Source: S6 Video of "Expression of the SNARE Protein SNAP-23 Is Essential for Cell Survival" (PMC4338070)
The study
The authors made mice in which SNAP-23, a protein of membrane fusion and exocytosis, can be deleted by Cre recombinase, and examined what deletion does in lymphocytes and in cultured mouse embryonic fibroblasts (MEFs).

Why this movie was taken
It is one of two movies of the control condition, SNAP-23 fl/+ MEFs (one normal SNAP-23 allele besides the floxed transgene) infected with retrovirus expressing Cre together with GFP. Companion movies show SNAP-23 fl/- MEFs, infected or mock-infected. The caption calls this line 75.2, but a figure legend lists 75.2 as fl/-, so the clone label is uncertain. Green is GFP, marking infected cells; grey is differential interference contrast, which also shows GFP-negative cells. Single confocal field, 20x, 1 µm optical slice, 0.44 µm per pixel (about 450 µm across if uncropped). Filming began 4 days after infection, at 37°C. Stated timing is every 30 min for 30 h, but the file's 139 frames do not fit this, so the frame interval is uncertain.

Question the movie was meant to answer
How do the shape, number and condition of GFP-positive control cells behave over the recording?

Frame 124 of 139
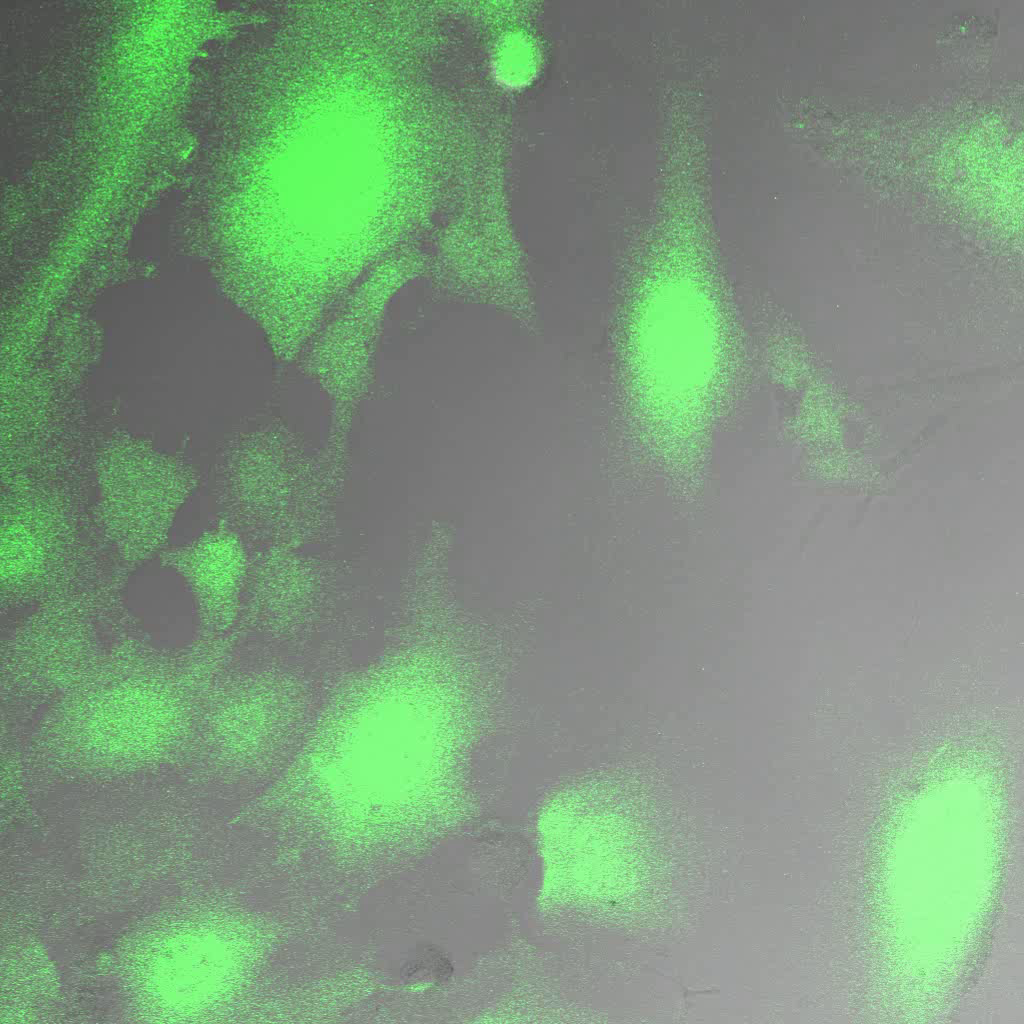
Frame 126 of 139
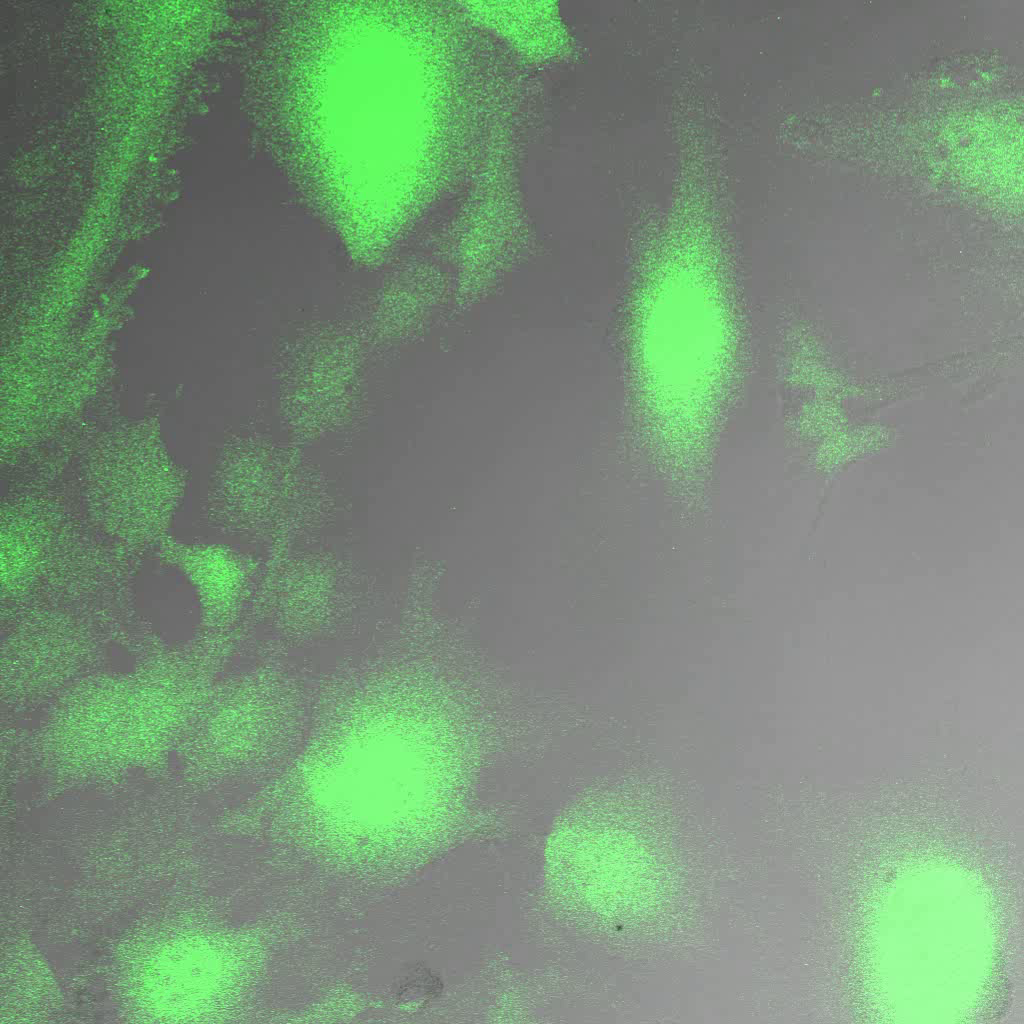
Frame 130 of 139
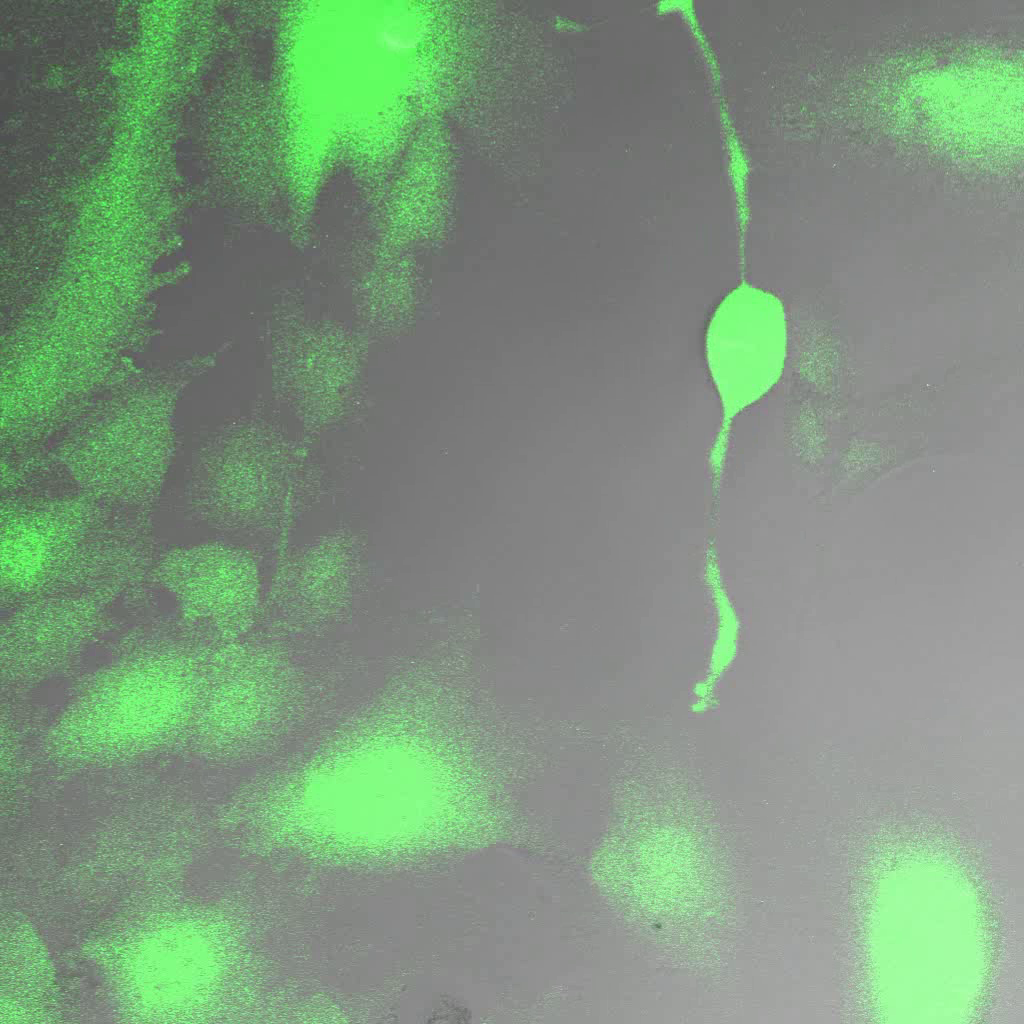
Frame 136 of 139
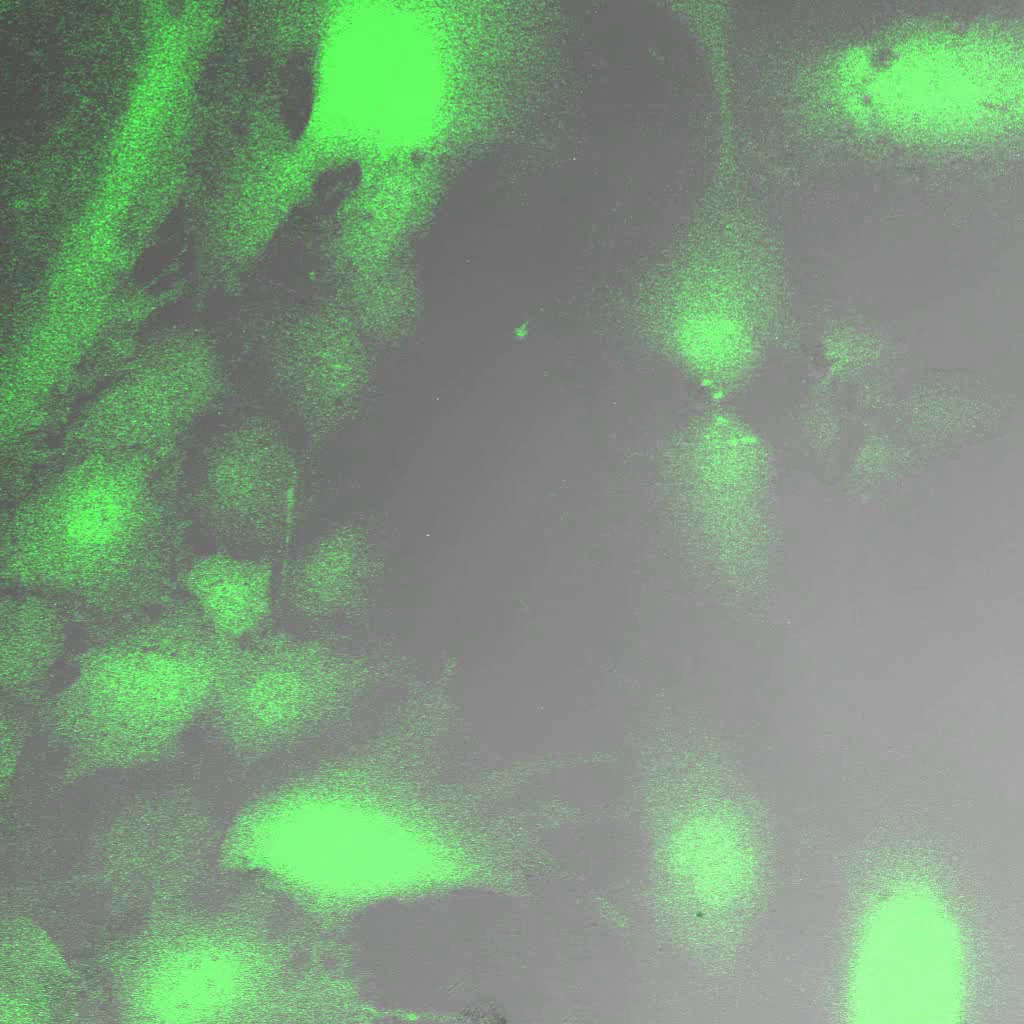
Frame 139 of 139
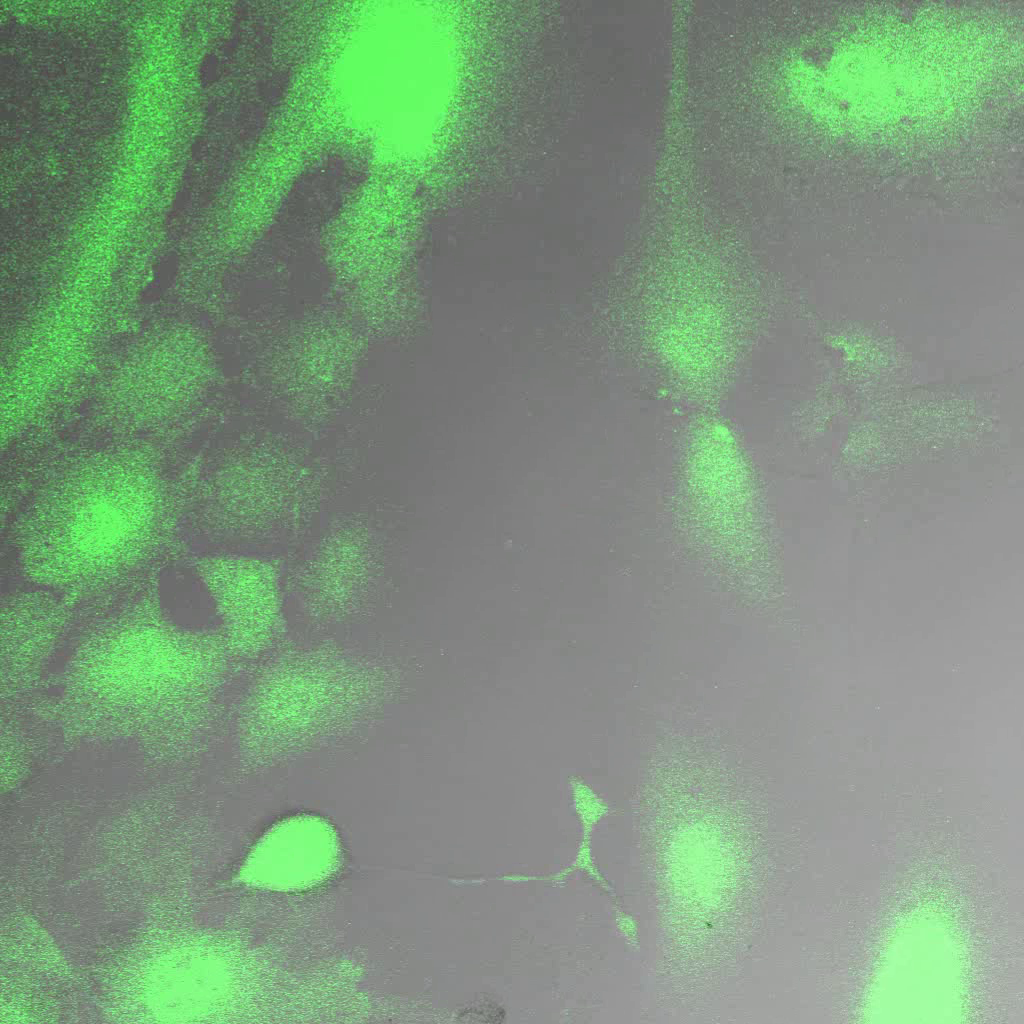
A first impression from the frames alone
A mitotic cell parks much cytoplasm in beaded strands and its daughters spread back along the same line. Seen: at frame 130 the body is a teardrop on two long strands with thick GFP-filled swellings. At frame 131 the body is a sphere and the strands look broken into separate pieces. By frames 135-139 two daughters extend along the same axis, with small bright bodies between them. Known: retraction fibres can guide spindle orientation and respreading. Inference: the swellings look like pearling of a tensed membrane tube and may return volume to the daughters. Whether the pieces stay connected by tubes too thin or out of focus to see is open, and is the unusual part.

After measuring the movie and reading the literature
Dividing fibroblast keeps two beaded arms while rounding
A spindle-shaped fibroblast rounds up to divide but leaves two thin, beaded, cytoplasm-filled arms stretched out on either side, and its two daughters then lie along the same line, which fits a known way for attached cells to remember their shape.

Not testable here: whether the strands guide the daughters, whether bead contents return, and whether membrane tension makes the beads. There is one optical slice, no membrane or DNA label, and no cutting or bleaching.

What is seen is clear. A bright spindle-shaped fibroblast in the control movie rounds between frames 128 and 131, furrows at 132 and leaves two spread daughters to the end. Its two arms do not empty; they become strands with a few irregular filled swellings, spanning at least 290 um with the body. The first reader's sequence is right.

Two emphases need correction. "Much cytoplasm" is generous: the swellings take up to 43% of projected area but only about 7-14% of estimated volume at frame 131, and 11-20% at frame 130, roughly. And the strands probably only look broken: faint green lies on the expected line in the lower gaps and upper part of the top gap. The rest of the top gap is weak, and compression limits the test. One frame later the upper swelling has a thick stalk to the daughter.

The daughters stay within about 14 degrees of the strands, but the cell's long shape before division predicts the same line. The upper swelling appears to merge into its daughter's arm. The lower tip bead, still there at 132, is not detected at 133 and the lower daughter does not visibly reach it again, so return is not general even within this cell. Swelling area did not fall between 130 and 131, and summed green is too unstable to show conservation.

Of nine rounding events viewed closely, two show swollen strands followed by division along them: this one and a cell in the second control movie. Another in that movie has short plain strands. One strand-bearing cell produced four daughters displaced from its strand; four others lacked clear long strands; one was cut off by the movie's end. Four movies are untested.

The source text says these cells appeared healthy, and Fig 6 and S1 Fig show counts, flow cytometry and a blot. Retraction fibres as shape memory and respreading guides are established, and 3T3 fibroblasts in fibrin are reported, second-hand, to keep long protrusions while rounding. What is left is a few filled swellings on a flat dish: a handsome, ordinary case of a known kind.

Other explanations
1. Pearling of a tensed tube as the cause of the swellings: untested. Only three or four irregular swellings, no regular spacing; local adhesion or uneven emptying would look the same. About 35%.
2. A strand truly severs: against, faint threads in the lower gaps and an upper stalk one frame later; the weak top-gap signal does not exclude it. About 15%.
3. The gaps are made by the 1 um slice, display and compression: part of the best explanation. About 75%.
4. Apoptotic shrinkage: against, furrow and two spread daughters to f139. Under 3%.
5. Daughters follow the mother's long axis, not the strands: the axes coincide in the main event, so this cannot be separated. The one strand-bearing division whose products were displaced (S6 f14-19) speaks against strands always guiding. About 40%.
6. Bright bodies between the daughters are returned strand beads: unlikely, they sit at the furrow and fit blebs or midbody debris, inferred. About 5%.

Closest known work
PMC4872764 (opened), nearest: elongated tumour cells divide along their long axis in 3D; it also states that in separate work Swiss 3T3 fibroblasts in fibrin keep long attached protrusions while the bodies round, and divide along them. That 3T3 paper was not opened. Left as different here: flat glass, and a few swellings on the arms.
PMC7614879 (opened): retraction fibres tether rounded MCF10A cells, guide the spindle, keep a memory of shape and guide respreading. Same principle; thick filled swellings not mentioned in the passages read.
PMC7619237 (opened): elongated endothelial cells fail to retract long processes and give unequal daughters; here the body rounds nearly fully.
PMC4610218 (opened): tip cells round while front filopodia stay active; blebs lie between daughters.
PMC7617726 (not opened, abstract): swellings on retraction fibres of migrating cells (migrasomes).
PMC7521479, PMC4910015 (not opened, abstracts): retraction fibres and adhesion geometry orient the spindle.

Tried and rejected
Gain-3 display was saturated white. Per-row thread search picked compression blocks off the path, replaced by line means against shifted lines, with nulls on the left side only because neighbours lie on the right. Summed green as a mass measure was dropped: saturation and one slice make it vary 1.46-2.50 million over f126-139. Volume fractions after f132 were not used, since the spread daughters are not round in section. Searches for pearling or beaded mitotic strands gave no direct match.

